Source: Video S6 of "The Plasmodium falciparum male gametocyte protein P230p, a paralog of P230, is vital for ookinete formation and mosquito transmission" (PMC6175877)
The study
The authors use CRISPR/Cas9 to disrupt the p230p gene in the human malaria parasite P. falciparum (NF54 strain) and compare mutant (PfΔp230p) with wild-type parasites in gametocyte, gamete and mosquito stages. P230p is made only in male gametocytes and gametes.

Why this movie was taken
Videos S1-S6 show live day-14 gametocyte cultures, activated by mixing 1:1 with fetal calf serum at room temperature and examined about 10-20 min later by light microscopy in a Bürker counting chamber. The background is human red blood cells. The caption does not say which parasite line is in this file; it may be wild type or PfΔp230p (mutant more likely, but unsure). One panel, transmitted light, no fluorescent marker; the yellow-brown tint is not a reporter. Thin double black lines near the bottom edge look like added marks; their meaning is not given. No clock or scale bar is visible; frame interval is not stated.

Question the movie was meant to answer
After activation, are exflagellating male gametocytes present, and how do they and the surrounding red blood cells behave towards each other?

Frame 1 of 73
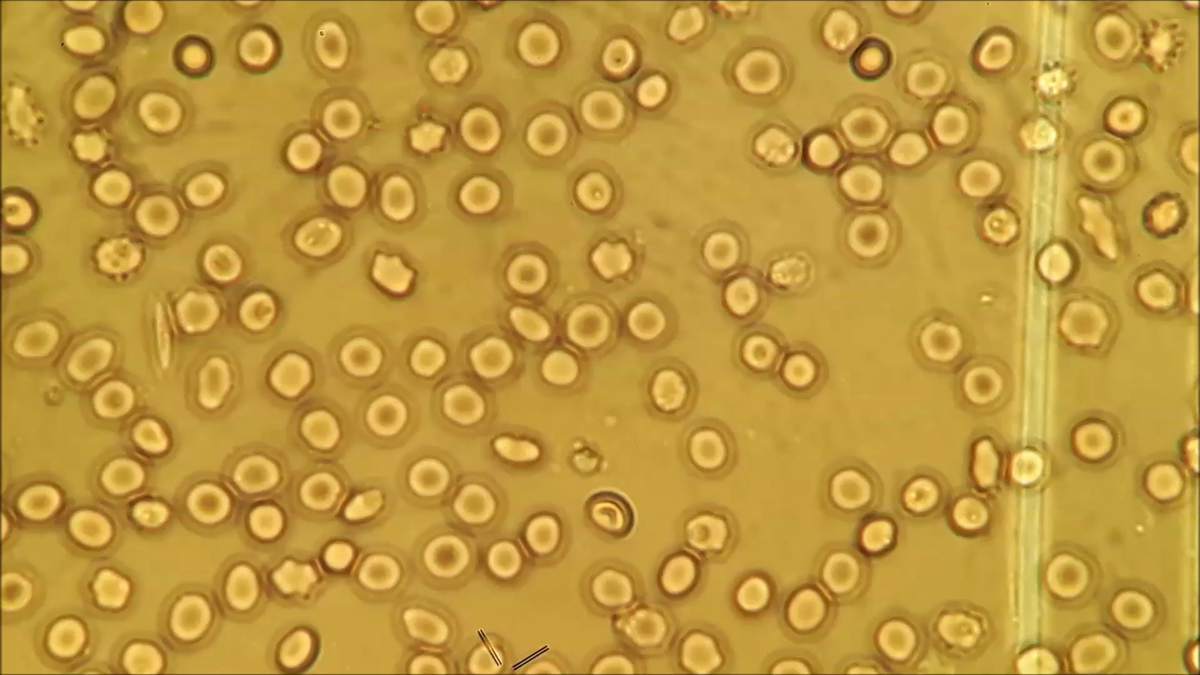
This culture mixes human red blood cells with mature P. falciparum gametocytes, the sexual stages that a mosquito takes up. Serum and the drop to room temperature, standing in for the mosquito midgut, trigger activation. From other work, a male gametocyte then rounds up, replicates its DNA three times, assembles axonemes and escapes its host cell, and after about 15 minutes releases up to eight flagellated microgametes (exflagellation; PMC8853644). In wild type, the beating gametes bind nearby red cells and gather them into clusters called exflagellation centres. P230p is made only in males, so its loss could affect gamete formation, red-cell binding or a later step such as fertilisation. The movie tests the first two, although the parasite line here is not stated.

At this moment the red cells are mostly dispersed discs, with some in short chains or loose groups and no tight rosette. Several are crenated, probably from culture age or medium rather than parasite attack. The best candidate for an activated male is a rounded, granular body, smaller than a red cell, lying alone in a clearing just above a cup-shaped red cell. It carries a dark clump to one side, probably the haemozoin pigment a rounded gametocyte keeps. One slender, pointed cell with grains along its middle, beside a crenated red cell, is probably a gametocyte that has not rounded up; its sex cannot be read. No flagellum can be made out in this single frame; beating would reveal one.

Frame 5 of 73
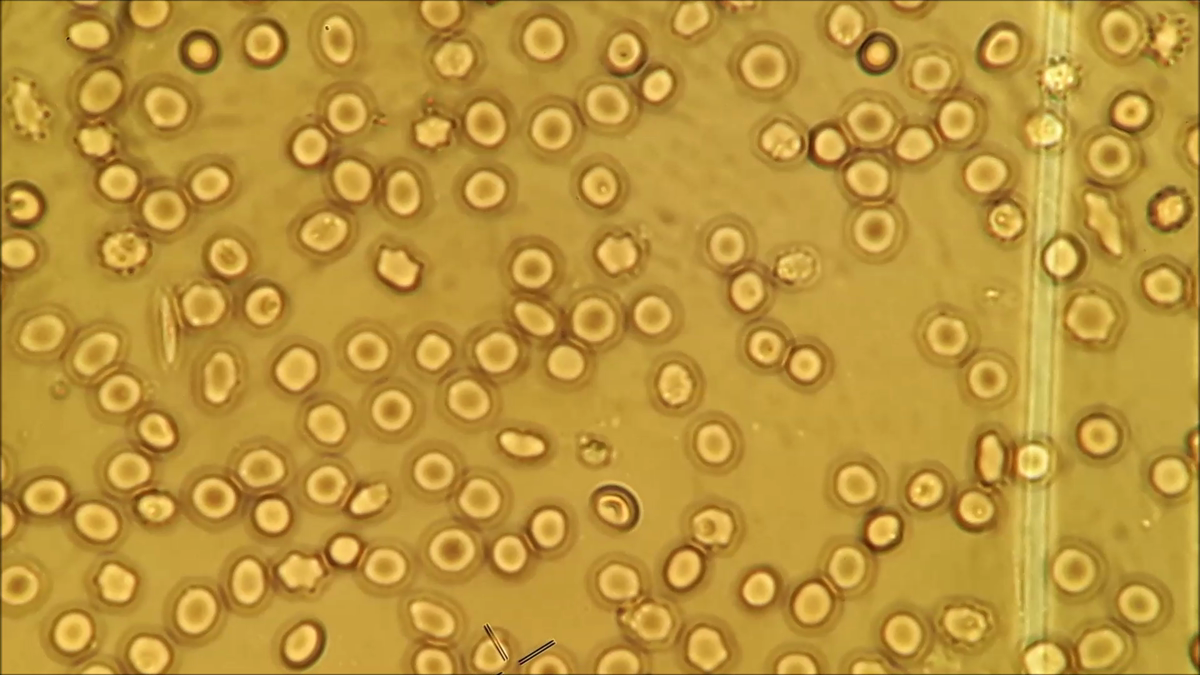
The rounded, granular body in the clearing now gives a first hint of an active male: by frames 4-5 faint beads in a line appear beside it, on the side away from the cup-shaped red cell, where little was resolved at frame 1. A microgamete flagellum would look like this when only parts of its wave lie in focus, though at this contrast it is only probable. The body itself stays in its clearing.

The red cells show no sign of being pulled. Single discs, chains and crenated cells shift together by about a fifth of a red-cell width, and the chamber's ruled line and the added marks shift with them, so the view is moving rather than the cells. A microgamete holding a red cell would instead tug it out of step, making it wobble, rotate or gather with others.

The slender probable gametocyte keeps its pointed ends beside its red-cell neighbour, so it shows no rounding up; this interval is too short to say whether it has responded to activation.

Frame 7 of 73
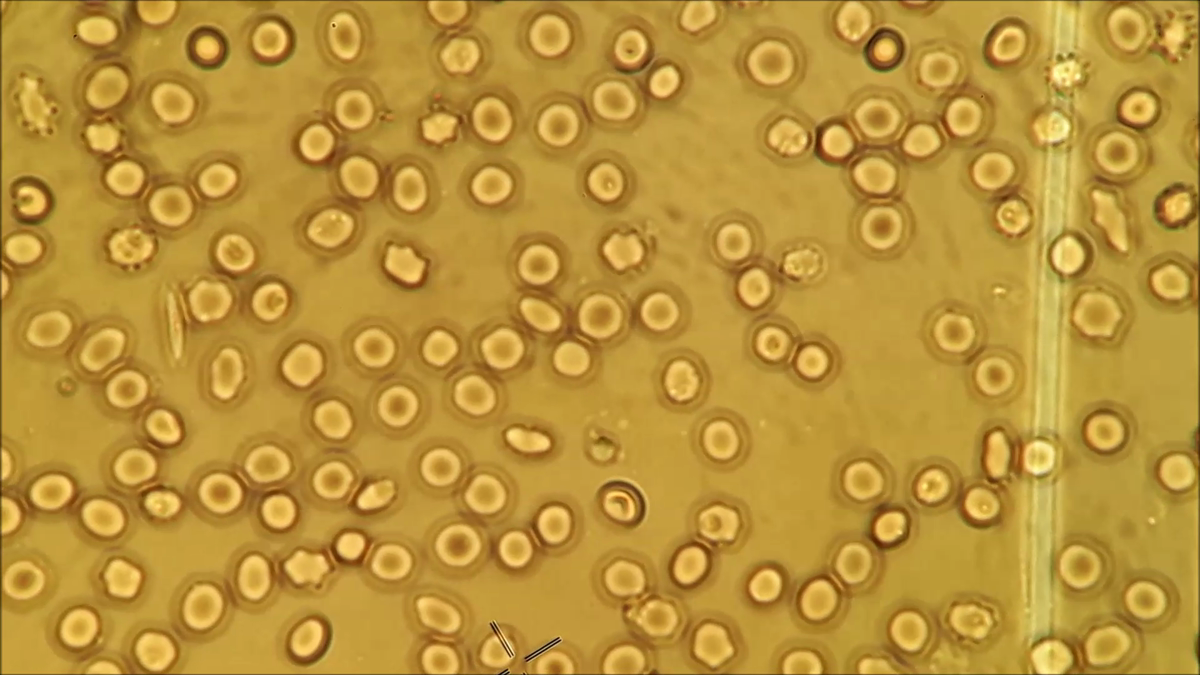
The male candidate in the clearing keeps moving something thin: the beaded trace beside the granular body shifts and by frame 7 arches over the side away from the cup-shaped red cell, while the body hardly moves. A trace that swings around a nearly still body fits a flagellum beating from it better than tumbling debris, although it is still faint.

The red cells are not involved. Single discs, pairs, chains and crenated cells move by the same small step with the whole view, and touching cells keep their partners and spacing. A microgamete pulling on one cell would break that pattern locally; contact alone, as in these chains, is not evidence of gamete binding.

The slender probable gametocyte keeps its length, tilt, pointed ends and gap from its crenated neighbour. It therefore shows no rounding up or escape from its host cell, though an immature, unresponsive or slow cell would look the same over so short an interval.

More of the added marks enters the view and they now look like the arms of a cross, probably an eyepiece crosshair rather than a pointer to a parasite.

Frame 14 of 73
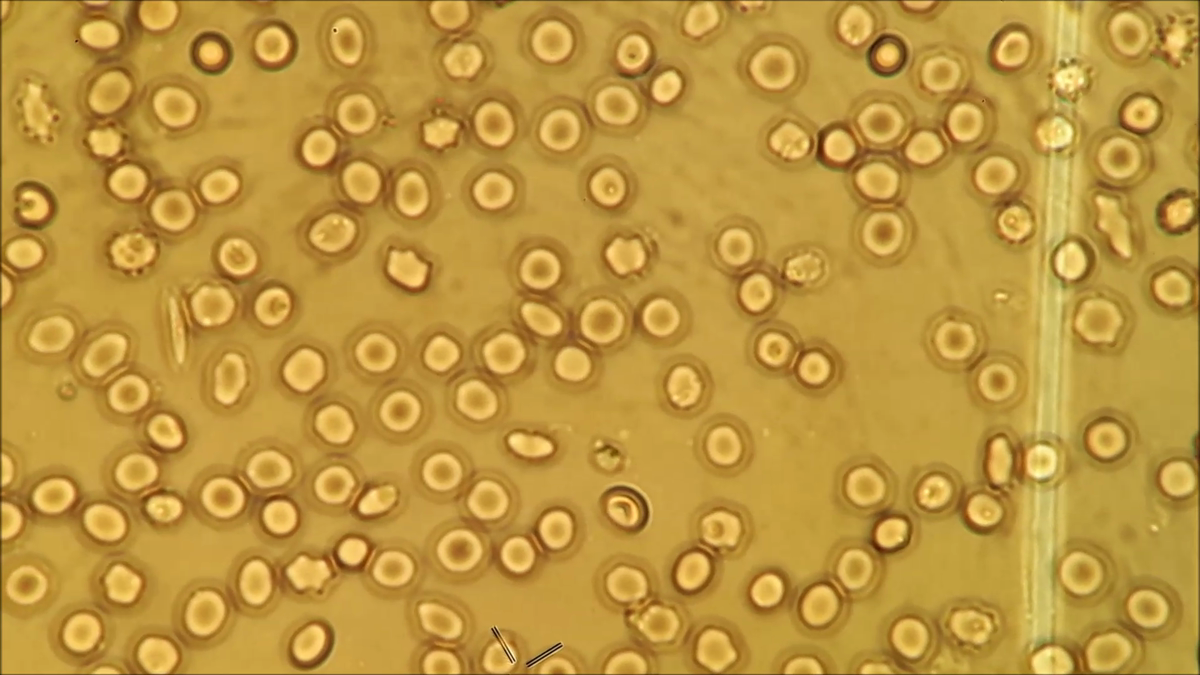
The male is exflagellating. A thin, beaded flagellum now extends from the granular body and sweeps from above it toward the elongated red cell at the edge of the clearing (frames 9-14), reaching a little more than one red-cell width from the body's centre. The body that carries it hardly moves and keeps its dark clump, so the motion belongs to the thread, as expected of a microgamete beating while still attached to the parent cell. Debris rocking by Brownian motion would not send out a thread that changes direction from frame to frame.

In frames 11-14 the flagellum lies against or across the margin of that elongated red cell, yet the cell stays in place. This is a brush without capture, or a pass at a different height; either way, no red cell is being towed.

All other discs, chains and crenated cells shift together, first one way and then back, along with the chamber's ruled line, so that motion comes from the view. Touching cells keep their partners and spacing. The slender probable gametocyte stays elongated beside its crenated neighbour, with no rounding up.

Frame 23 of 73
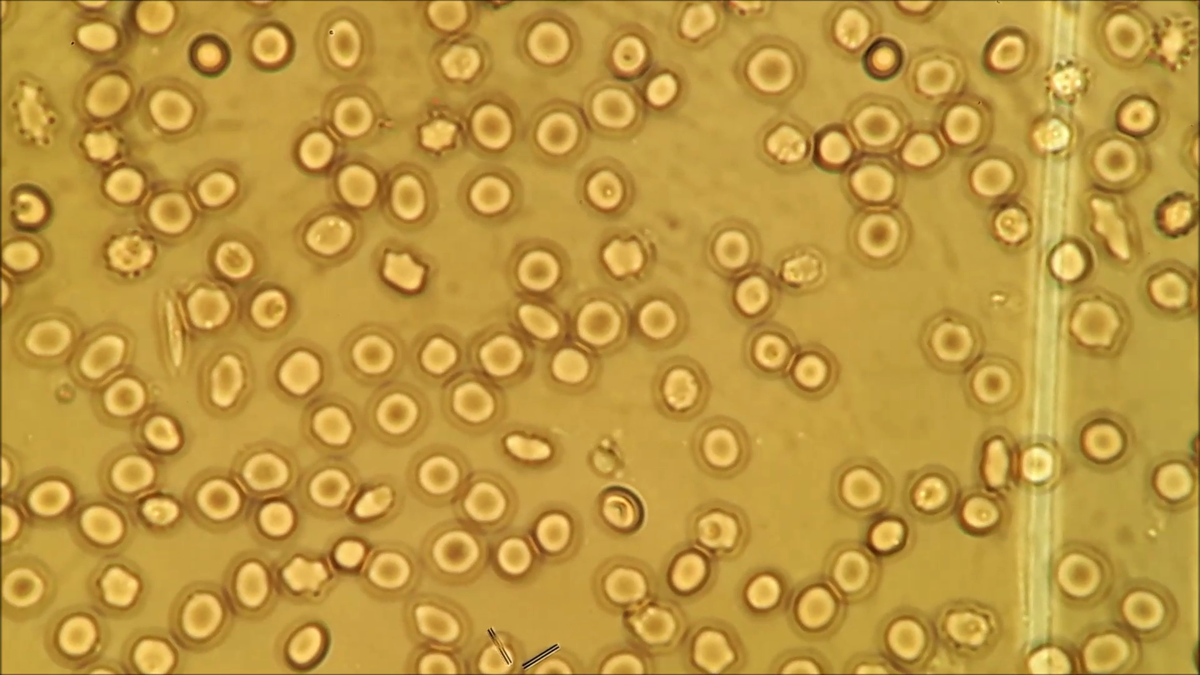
The male keeps beating without gathering red cells. Its flagellum is still at the margin of the elongated red cell in frames 14-16, then swings over the body as a beaded thread (frames 18-20) and returns toward the same cell by frames 22-23. Part of the thread often drops out between its visible ends, probably because the wave passes through the focal plane, so an apparent gap need not mean that a gamete has detached.

The granular body turns slightly and shifts by only a small fraction of a red-cell width. The elongated red cell holds its position through both visits, so the flagellum is not visibly stuck to it. No cluster is gathering around this male.

Elsewhere discs, chains and crenated cells jitter together with the ruled line and return almost to where they were, which is movement of the view rather than flow or parasite pulling. The slender probable gametocyte keeps its pointed ends and its gap from the neighbouring red cell. It still shows no rounding up, so it gives no evidence of activation.

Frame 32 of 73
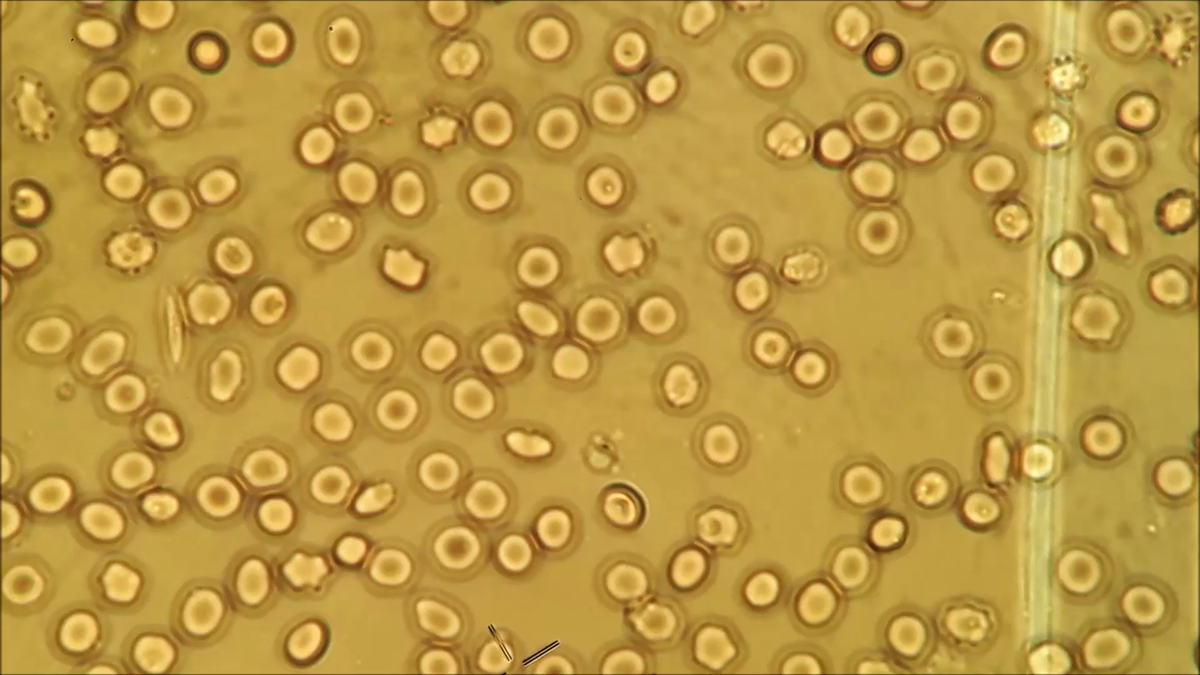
The male continues to exflagellate at first, and then its flagellum is harder to see. A beaded thread stretches toward the elongated red cell in frame 24 and bends in frame 25. In frames 26-29 a shorter segment lies close to the body, and by frames 30-32 little projects beyond a stub. The flagellum has probably folded against the body or swung out of focus; the movie does not show that beating stopped or that a gamete was released.

The red cells remain unaffected: discs, chains and crenated cells jitter together with the view and keep their neighbours, and the elongated cell is not drawn in. The cup-shaped red cell next to the male slowly changes its inner profile without leaving its place. It is probably tilting by thermal rocking, although stirring by the nearby flagellum could add to this.

The slender probable gametocyte stays pointed and unrounded. It gives no sign of responding, but one cell of unknown sex cannot distinguish a mutant defect from immaturity or failed activation.

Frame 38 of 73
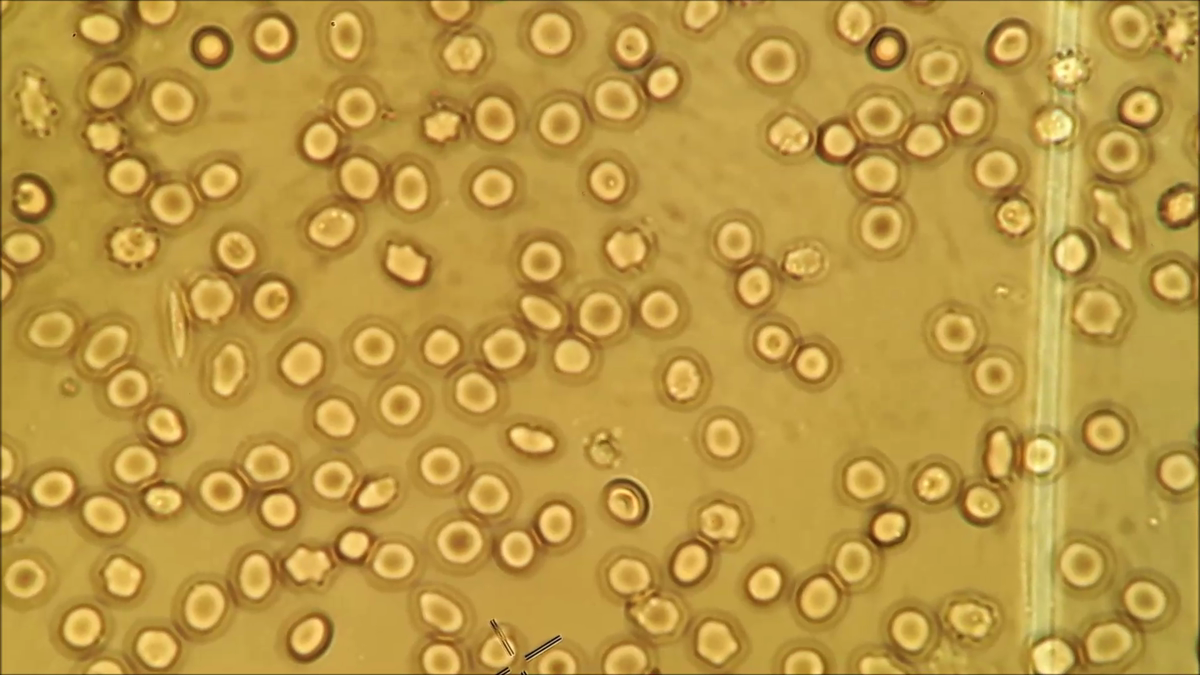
The male's flagellum comes back into view. After several frames with only a stub, a faint arc lies over the body in frames 35-36 and a thin beaded trace projects from it again by frames 37-38, so the quiet spell was probably folding or loss of focus rather than the end of exflagellation. The granular body turns a little in place, and no red cell is attached to it.

The red cells remain passive. Discs and chains jitter together with the view and keep their partners, with none towed or gathered toward the male.

The crenated red cell beside the slender probable gametocyte changes slightly: the small bright spot on its lower margin turns into a projecting spicule at about frame 35 and is still there at frame 38. The cell probably rolled, bringing an existing projection into profile. The gametocyte keeps its pointed ends and its gap from this cell, so nothing suggests that it pulled on it or has begun rounding up.

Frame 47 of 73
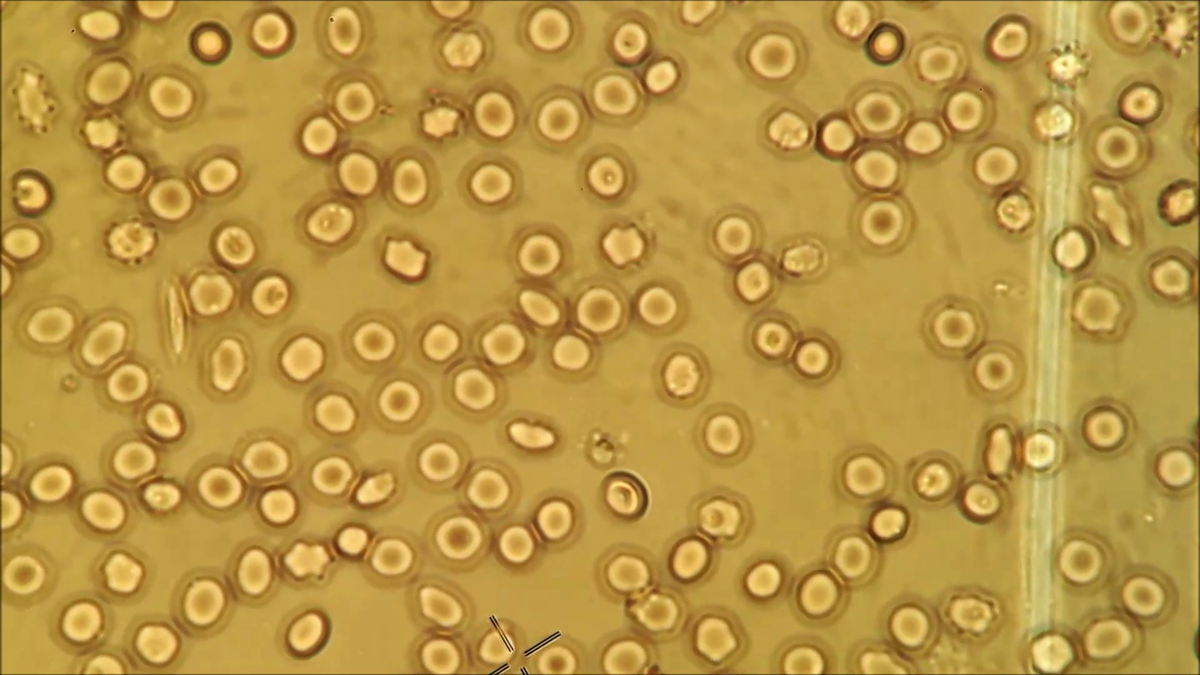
The male goes on beating beside red cells that it does not hold. A faint loop stands off the body in frames 40-41, and a bright bead with a short thread lies close to it in frames 42-43; afterwards only faint traces show. The granular body meanwhile moves toward the cup-shaped red cell by roughly a sixth of a red-cell width, a small step that beating, diffusion or both could produce. The cup-shaped cell does not move to meet it.

The other red cells shift together and keep their partners without being towed or gathered.

The crenated cell beside the slender probable gametocyte loses the spicule from its outline partway through this interval, leaving a smooth edge with a small bright spot just inside it. The projection most likely turned to face the viewer as the cell rolled, which argues against a lasting shape change. The gametocyte keeps its tilt, points and gap from this cell, so it neither drives that motion nor shows rounding up.

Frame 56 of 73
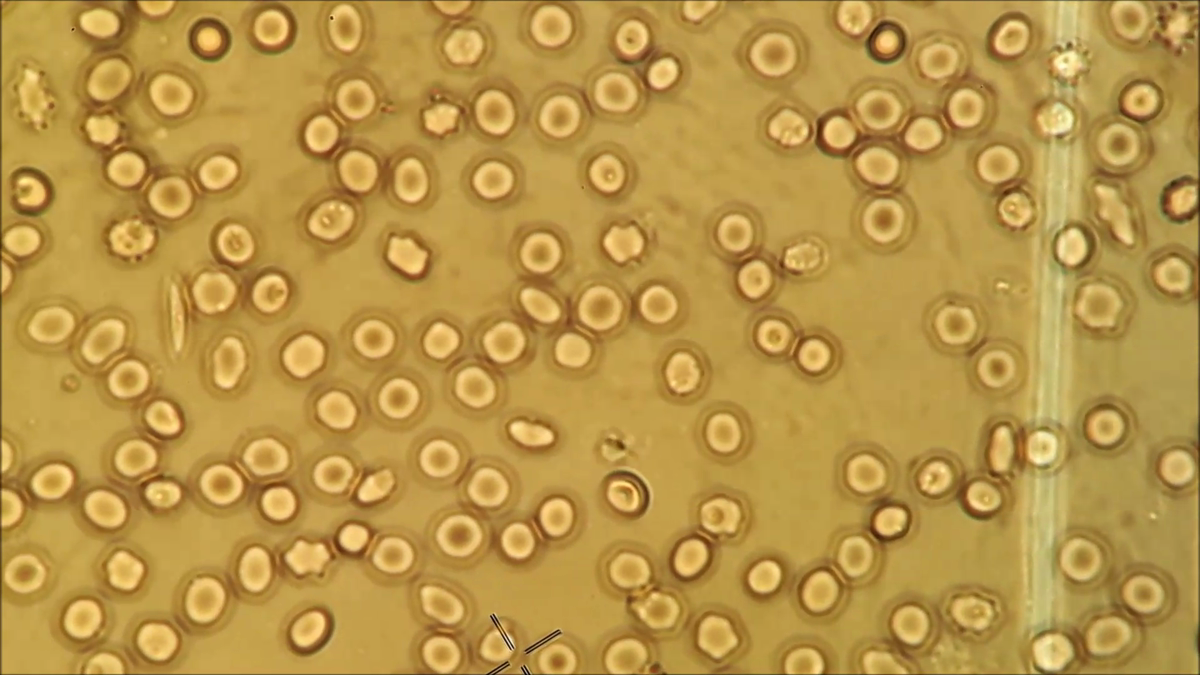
The male meets a red cell without capturing it. Its granular body comes right up to the rim of the cup-shaped red cell by about frame 52, then slides sideways along it by roughly a quarter of a red-cell width (frames 53-56). The cup-shaped cell stays within a small fraction of its width, so it is neither gripped nor dragged. Beads and short threads flick out from the body's far side in frames 51-54, and short projections remain at frame 56, so the flagella are still active. Beating could drive the slide, although diffusion could contribute.

The other red cells hold their places relative to one another, and no rosette begins to form around the male.

The crenated cell beside the slender probable gametocyte keeps turning: its bright spot moves further round the lower margin, away from the gametocyte. This cell is far from the male, so its turning is probably thermal. The gametocyte remains pointed and unrounded, showing no sign of activation.

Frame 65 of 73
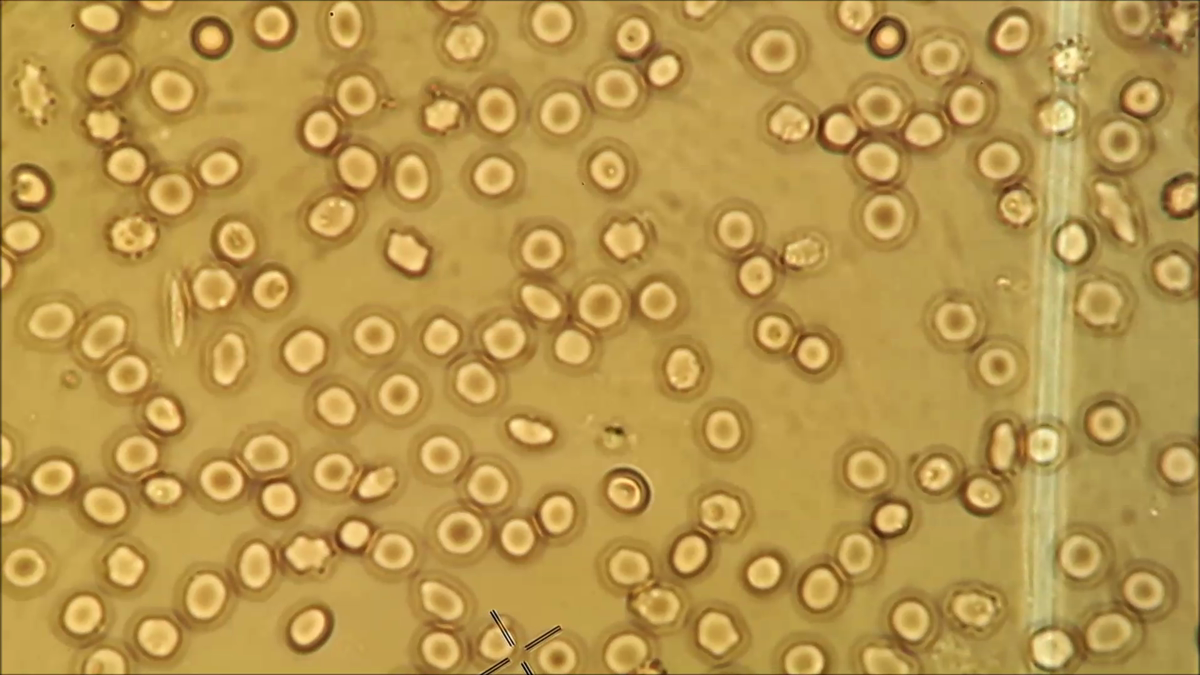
Exflagellation is now plainest: in frames 59-60 a curved flagellum stands out on one side of the granular body while a shorter projection shows on the other, so the male carries at least two microgametes. Thin, wavy threads extend again in frames 61, 63 and 65, in different directions each time. The dark clump, probably haemozoin, stays in the body, as expected if it is the parent cell from which the gametes are emerging.

The male moves off the cup-shaped red cell by roughly a fifth of a red-cell width, and that cell does not follow. Contact therefore left no lasting attachment, which is the opposite of the adhesion that builds an exflagellation centre.

Elsewhere the red cells move only with the view and keep their partners. The slender probable gametocyte stays pointed and unrounded beside its crenated neighbour, which keeps its bright spot and shows no further clear roll.

